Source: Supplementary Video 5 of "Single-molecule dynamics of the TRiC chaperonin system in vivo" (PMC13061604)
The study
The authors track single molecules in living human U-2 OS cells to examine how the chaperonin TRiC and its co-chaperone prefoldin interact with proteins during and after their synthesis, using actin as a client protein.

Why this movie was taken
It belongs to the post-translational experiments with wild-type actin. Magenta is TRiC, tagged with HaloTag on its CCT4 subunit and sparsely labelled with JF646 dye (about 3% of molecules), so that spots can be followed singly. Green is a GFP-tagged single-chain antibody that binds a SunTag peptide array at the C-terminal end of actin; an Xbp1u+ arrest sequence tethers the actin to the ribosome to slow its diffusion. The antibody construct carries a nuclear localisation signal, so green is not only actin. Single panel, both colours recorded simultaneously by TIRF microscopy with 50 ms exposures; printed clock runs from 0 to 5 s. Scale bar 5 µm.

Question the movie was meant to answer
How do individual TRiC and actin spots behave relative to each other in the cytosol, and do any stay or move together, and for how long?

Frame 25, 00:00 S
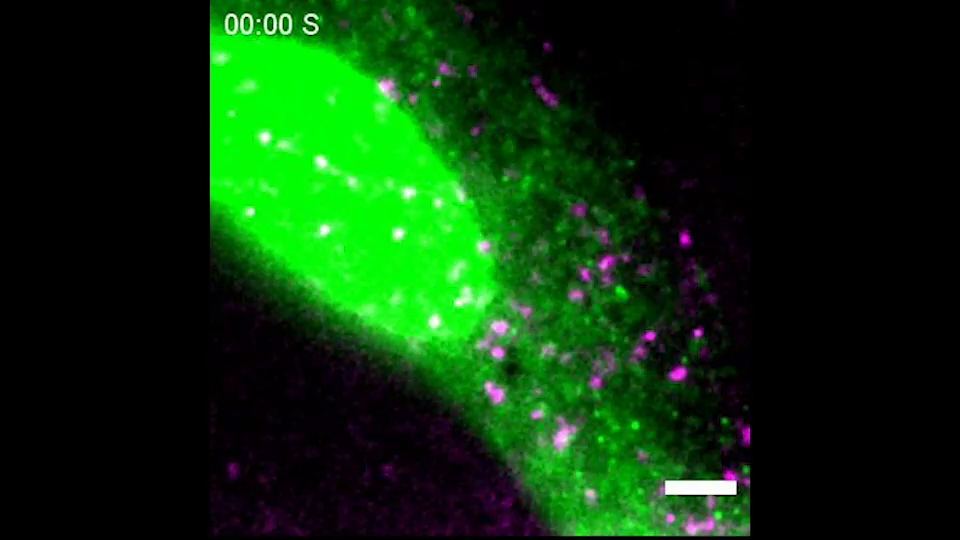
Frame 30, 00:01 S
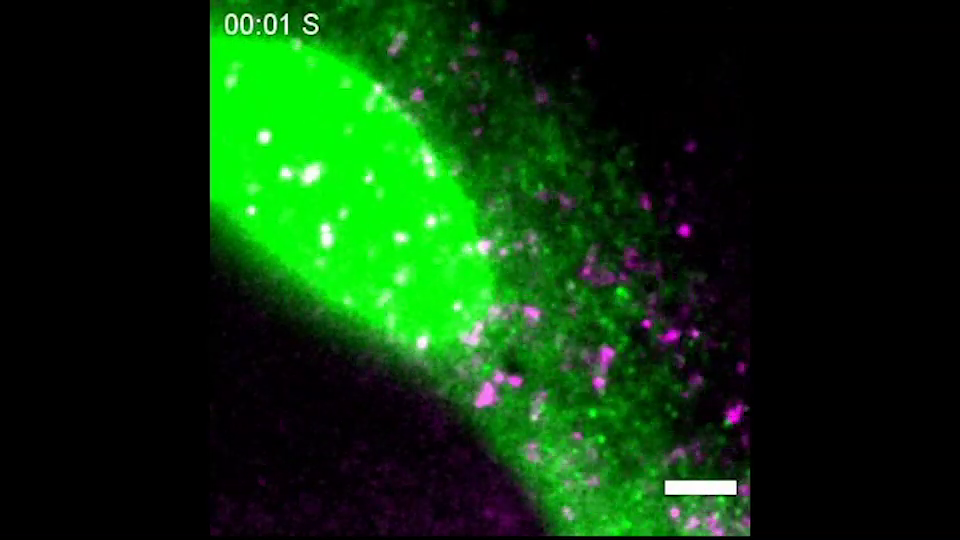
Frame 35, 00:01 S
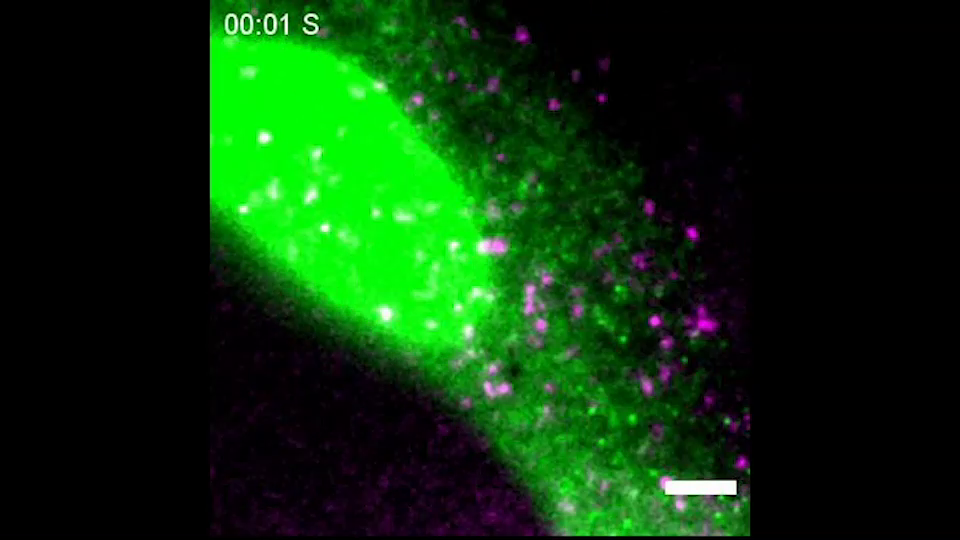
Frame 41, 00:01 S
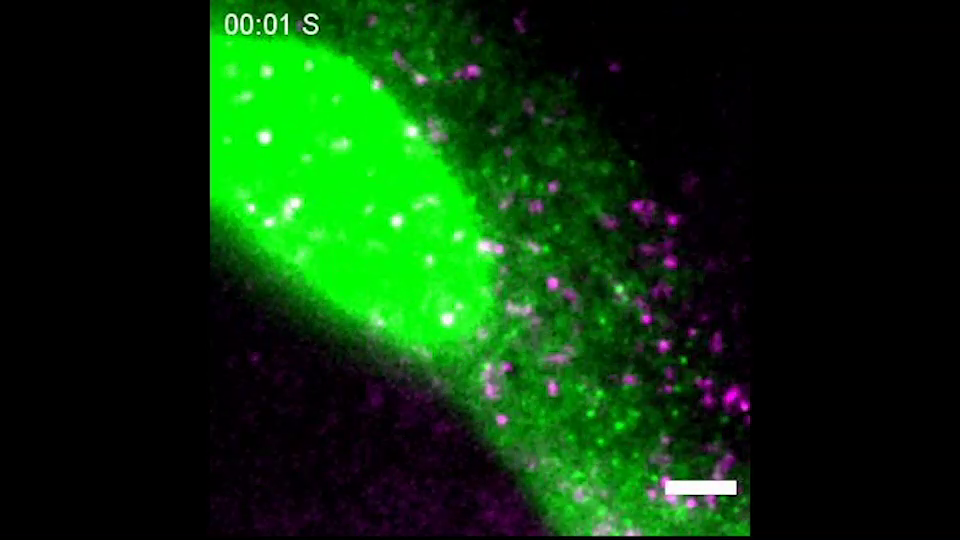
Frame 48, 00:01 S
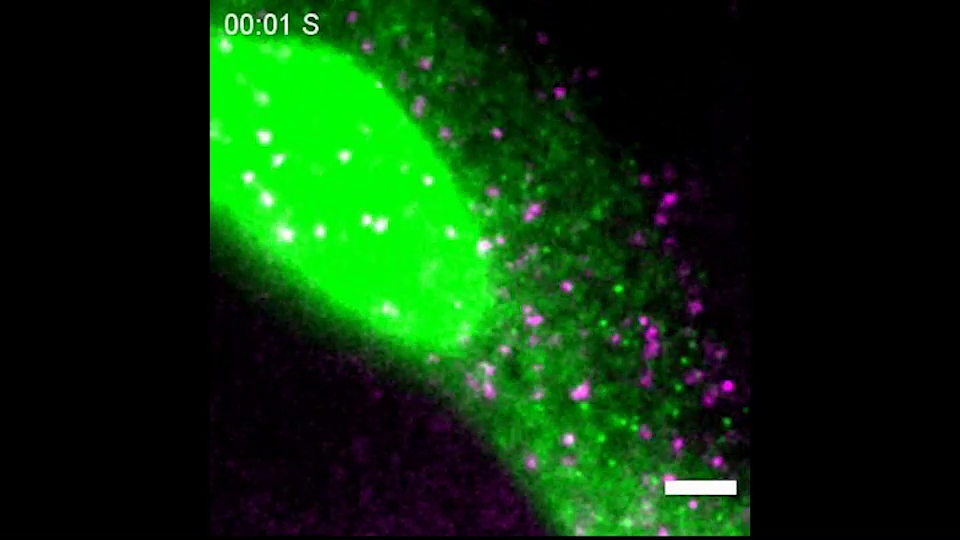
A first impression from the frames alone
Several separately noted TRiC holds may be one TRiC that creeps, pauses, backs up and stops dead for over 3 s. A compact TRiC spot appears in nearly every sampled frame from about 15 to 97, within an area roughly 1.5 µm across. The notes split it into a held TRiC, a creeping TRiC, one drifting back toward the nucleus, one that nearly stopped and one that later wandered. Joined up, it creeps toward the edge (about 25 to 33), pauses, returns, holds (about 41 to 48), shifts again, sits within about 0.1 µm (about 61 to 86), then loosens. No clear actin punctum accompanies it. If it is one molecule, this is among the longest TRiC holds in the cytosol and its carrier switches between mobile and anchored states, for example a polysome with an untagged client that docks on cytoskeleton or ER. That identity is inferred: neighbours crowd it around frames 48 to 58 and after 88, so exchange is possible.

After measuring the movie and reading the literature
One chaperonin spot drifts, stops, then drifts again
In one cell, a labelled TRiC chaperonin spot can be followed for up to 3.4 seconds as it drifts slowly, stops for about one second and drifts again, with no visible labelled actin beside it, although it is not proven to be the same molecule throughout.

TRiC is a large chaperonin that folds actin and other new proteins. About 3% of TRiC molecules carry a dye here, so single ones can be followed. The first reader suspected that several separately noted resting TRiC spots were one molecule. The spot and its changes in motion are there. The timing is not as claimed, and a single identity is likely only for the second half.

After removing repeated frames (101 exposures of 50 ms), a compact TRiC spot can be followed by eye from file frame 14 to about 100, or 3.4 s, within about 1.6 by 1.4 um. It drifts at roughly 0.1-0.4 um2/s, stops at frames 63-86, then moves again. The stop lasts about 1 s, not over 3 s, with a position scatter of 0.02-0.04 um. A two-state model fits the steps better than one state. It is 1 of 6 cytosolic holds in this movie, the only one with motion on both sides, and four others are longer.

Several results speak against one molecule. An automatic linker breaks the path at 39-40 and 48-51. Integrated brightness varies about twofold between segments, although the display is nearly saturated. A neighbour comes within 1 um at 91-93. Loss at 100-101 is not a clean bleaching step. In favour, no frame shows a second compact spot within 0.6 um, and an equally bright spot lies within 0.5 um of the path in under 1% of tests when it is absent.

Two artefacts were tested. The stop spans almost exactly one keyframe interval of the file, but its pixels keep changing and the next keyframe agrees. Green at the spot resembles leakage at other TRiC spots, so no tagged actin is seen with it.

Similar tracks occur in 4 of 4 other movies, with prefoldin as well as TRiC, in 2-9 tracks each. Chance linking is common there, and in the main movie the count is not above chance.

The paper boxes another spot in this cell (Fig. 2b). It reports that TRiC between client visits stays confined for 0.5-2 s within about 1.5 um, mostly stationary, otherwise sub-diffusive. Switching into a slow state of about 1.3 s is known for ribosomes co-moving with actin mRNA (PMC4764586). A polysome or untagged client as carrier is the simplest reading, but it is untested; raw intensities, a ribosome or ER label and puromycin are needed. What is left as new is one example track.

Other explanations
(1) The paper's off-state TRiC retained near a client by weak contacts (0.25): the same extent and time scale; cannot be separated because no client is visible. (2) Exchange between TRiC molecules at 39-40, 48-51 or 91-94 (about 0.5 for the whole path, 0.25 within 51-99): supported by the linking breaks and the brightness changes; opposed by the absence of a second spot within 0.6 um and low chance occupancy. (3) Video-compression freeze of the stop (under 0.03): timing fits, pixel changes do not. (4) Stuck dye, debris or free CCT4 subunit (0.1): motion before and after opposes a stuck dye; a subunit is not excluded. (5) Dim tagged actin present (0.1): green excess is leakage-like, but a very dim partner would be missed.

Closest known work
Nearest: PMC13061604 (opened): confined, stationary or sub-diffusive TRiC near clients; left as new is one example track that appears to pass between a mobile and a stopped state. PMC4764586 (opened, passages): beta-actin mRNA and co-moving ribosomes interconvert between fast and slow states, slow state 1.3 s for co-moving ribosomes; no chaperone. PMC11725819 (opened, passages): trigger factor in E. coli switches between ribosome-bound and free states in single tracks; another chaperone, bacterial. PMC13571230 (opened, passages): review restating the source paper. PMC9217131 (abstract only): mRNA recruitment to the ER, not chaperones.

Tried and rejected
Rejected: 'stops dead for over 3 s' (0.95-1.0 s); 'among the longest holds' (fifth of 6; 2.45, 1.75, 1.25 and 1.10 s are longer, some near the nuclear edge); 41-48 as a hold; codec freeze; visible actin partner; drift (0.05 px or less). Inconclusive: intensity as proof of one dye; move-stop-move counts in dense movies and in the main movie against chance. My first filter kept five re-encoded duplicates (106 frames); the later path and hold measurements use the 101 unique frames.

